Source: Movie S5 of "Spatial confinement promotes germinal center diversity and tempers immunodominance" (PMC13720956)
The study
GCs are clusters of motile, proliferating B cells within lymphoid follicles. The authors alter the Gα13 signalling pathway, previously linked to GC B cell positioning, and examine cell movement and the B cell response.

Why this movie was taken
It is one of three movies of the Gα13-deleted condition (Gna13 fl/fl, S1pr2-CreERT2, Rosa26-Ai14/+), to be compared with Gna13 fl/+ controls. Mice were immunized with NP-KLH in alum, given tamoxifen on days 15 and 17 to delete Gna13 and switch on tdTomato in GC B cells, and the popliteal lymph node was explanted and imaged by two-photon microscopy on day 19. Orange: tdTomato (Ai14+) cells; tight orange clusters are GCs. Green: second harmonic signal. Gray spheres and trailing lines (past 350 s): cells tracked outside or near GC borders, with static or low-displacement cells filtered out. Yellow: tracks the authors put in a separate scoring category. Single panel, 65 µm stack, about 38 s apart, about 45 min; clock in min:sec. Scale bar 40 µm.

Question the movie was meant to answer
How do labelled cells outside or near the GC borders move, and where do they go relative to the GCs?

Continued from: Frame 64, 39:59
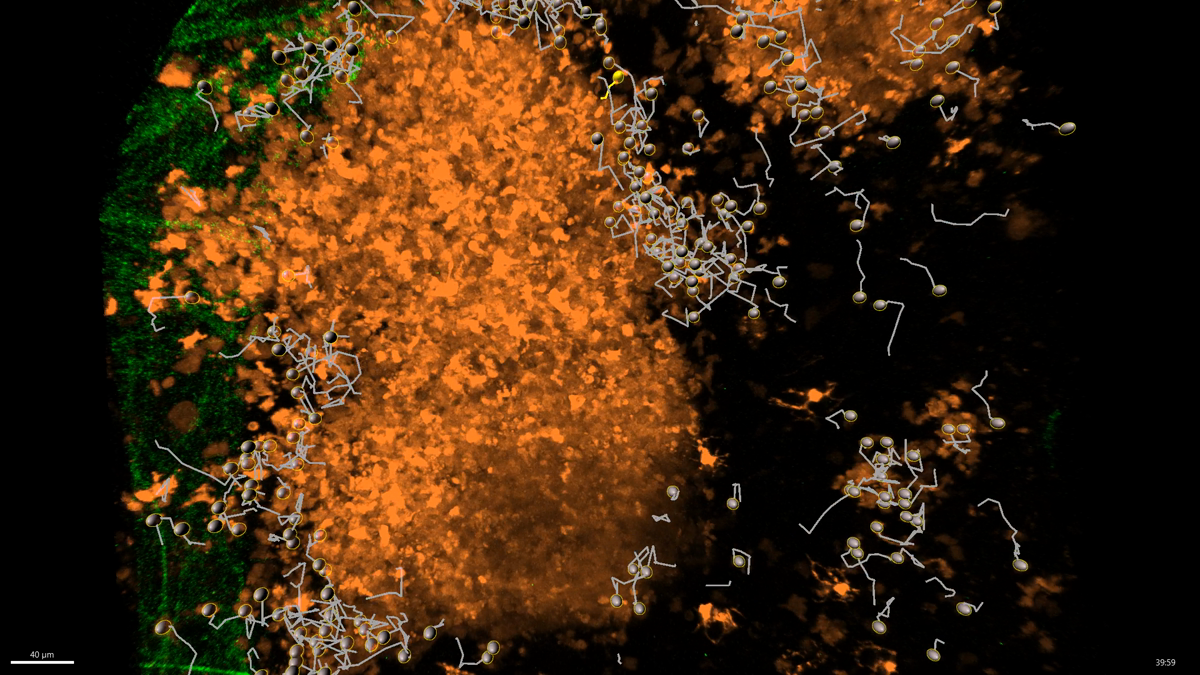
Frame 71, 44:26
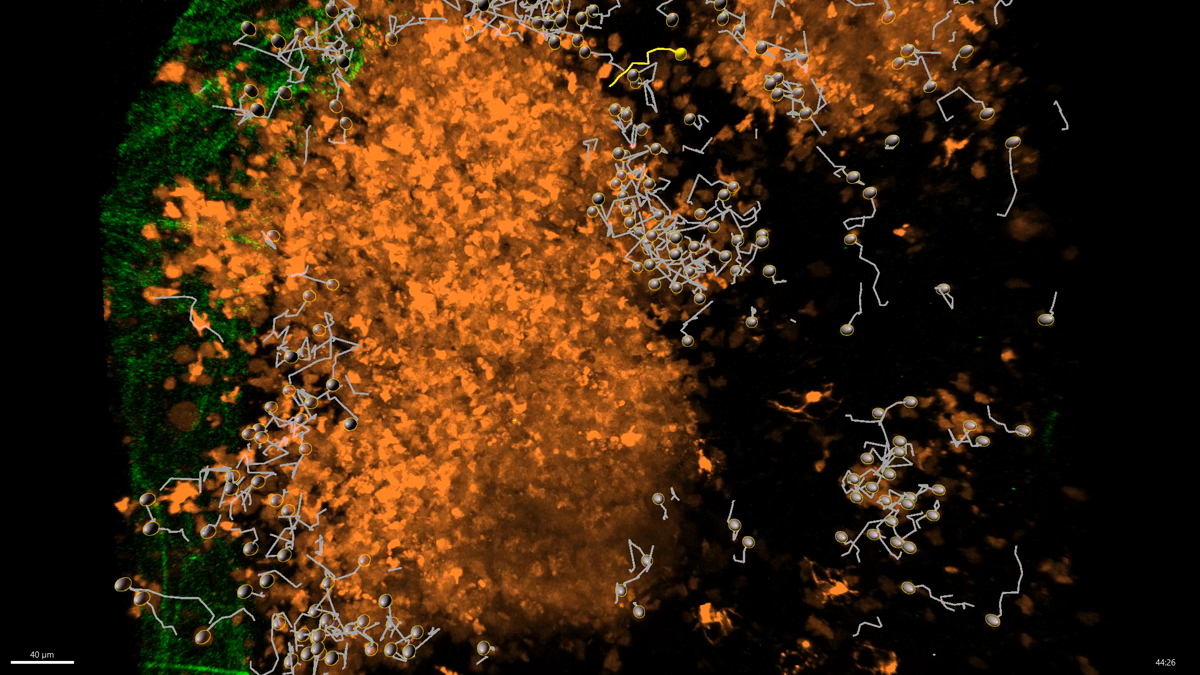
The gap between the GCs is being crossed again: the newly scored cell leaves the large GC and runs about 40 µm toward the second GC, at roughly 9 µm/min. It is still short of that border as the movie nears its end, so this shows exit and approach, not entry.

Elsewhere, outward trips and returns coexist. One cell descends from the second GC, and another moves about 30 µm toward the large GC's lower flank. Beyond the small cluster, one cell continues outward while another turns back toward it over nearly 40 µm. The distant cell that had been moving out beyond the gap turns and travels nearly 40 µm back toward the second GC.

On the capsule side, a cell runs roughly 50 µm outward over the collagen-rich zone, so outward traffic resumes there. Another heads in toward the notch, which persists at about the same size.

Without Gα13, GCs stay cohesive here while outlying cells exchange between borders, probably through persistent walking plus brief local guidance; controls must show what deletion changed.

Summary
Germinal centers (GCs) are cohesive clusters of crawling B cells, normally confined partly by Gα13 signalling (PMC11362015). After Gna13 deletion, the two large GCs and the smaller cluster persist throughout 45 minutes, while tdTomato cells outside them make runs at roughly 7–17 µm/min, pausing, turning and reversing. By 3:49, one cell has left each large GC and entered the gap between them. One reaches the second GC's margin by 13:20; the other stalls, runs toward the large GC by 22:51 and is at its border by 26:01. A third leaves the large GC and is still crossing at 44:26. The authors scored these three as trafficking between GCs; unscored cells also reach either border from the gap at 22:51, and one turns back by 26:01. Farther out, cells leave, approach or move between clusters, and a brief shared heading at 26:01 dissolves by 30:28. On the capsule side, a notch widens until about 13:20, stays open, and narrows gradually from about 26:00; one cell crawls out from its lower rim over the collagen-rich zone and arcs back to its upper rim by 39:59. Persistent walking with brief local guidance probably explains these mixed paths.

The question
Partly answered. Labelled cells outside or near GC borders are motile and take no single direction: they leave, approach, linger beside or turn back toward GCs, and some travel from one GC to another's border. Gap crossings show best at 3:49–13:20, 22:51–26:01 and 44:26; return to the border at 35:32–39:59; outward travel at 30:28 and 39:59. Arrival is clear, but entry is not, because cells become lost among bright neighbours and depth is flattened. Filtering out slow cells exaggerates motility, and short tracks hide final destinations. In one Gna13 fl/+ control movie, tracked cells also wander outside the GCs, but the frames compared show no highlighted GC-to-GC tracks, whereas another deleted movie has several. That fits more exchange after deletion, but GC spacing differs between movies, so the scored counts across animals must decide.

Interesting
First, the group beside the large GC persists for 45 minutes although its cells keep turning and some leave. It could be a local niche built on stroma or follicular dendritic cells. Moderately sure it persists, unsure why; stain for CXCL13, CD35 and stromal markers, and photoconvert the group to measure turnover.

Second, the capsule-side notch roughly doubles in area within ten minutes and then loses about a third over the rest of the movie, suggesting that an intact GC can have a fluid edge. Fairly sure of the change, less sure that it is remodelling: the follicle side slides 15–20 µm toward the capsule over the movie, which could help close the notch, and depth may drift. Examine single z-planes with a stable stromal reference, in controls too.

Third, branched tdTomato bodies well outside the GCs do not crawl; they move only with this slow tissue slide. They may be macrophages that engulfed cells dying after leaving, or labelled stromal cells. Similar bodies appear in a control, so deletion is not needed to form them. The macrophage identity is a reasonable guess; stain for CD68, MERTK and stromal markers, and use a caspase reporter to see whether outlying cells die near them.

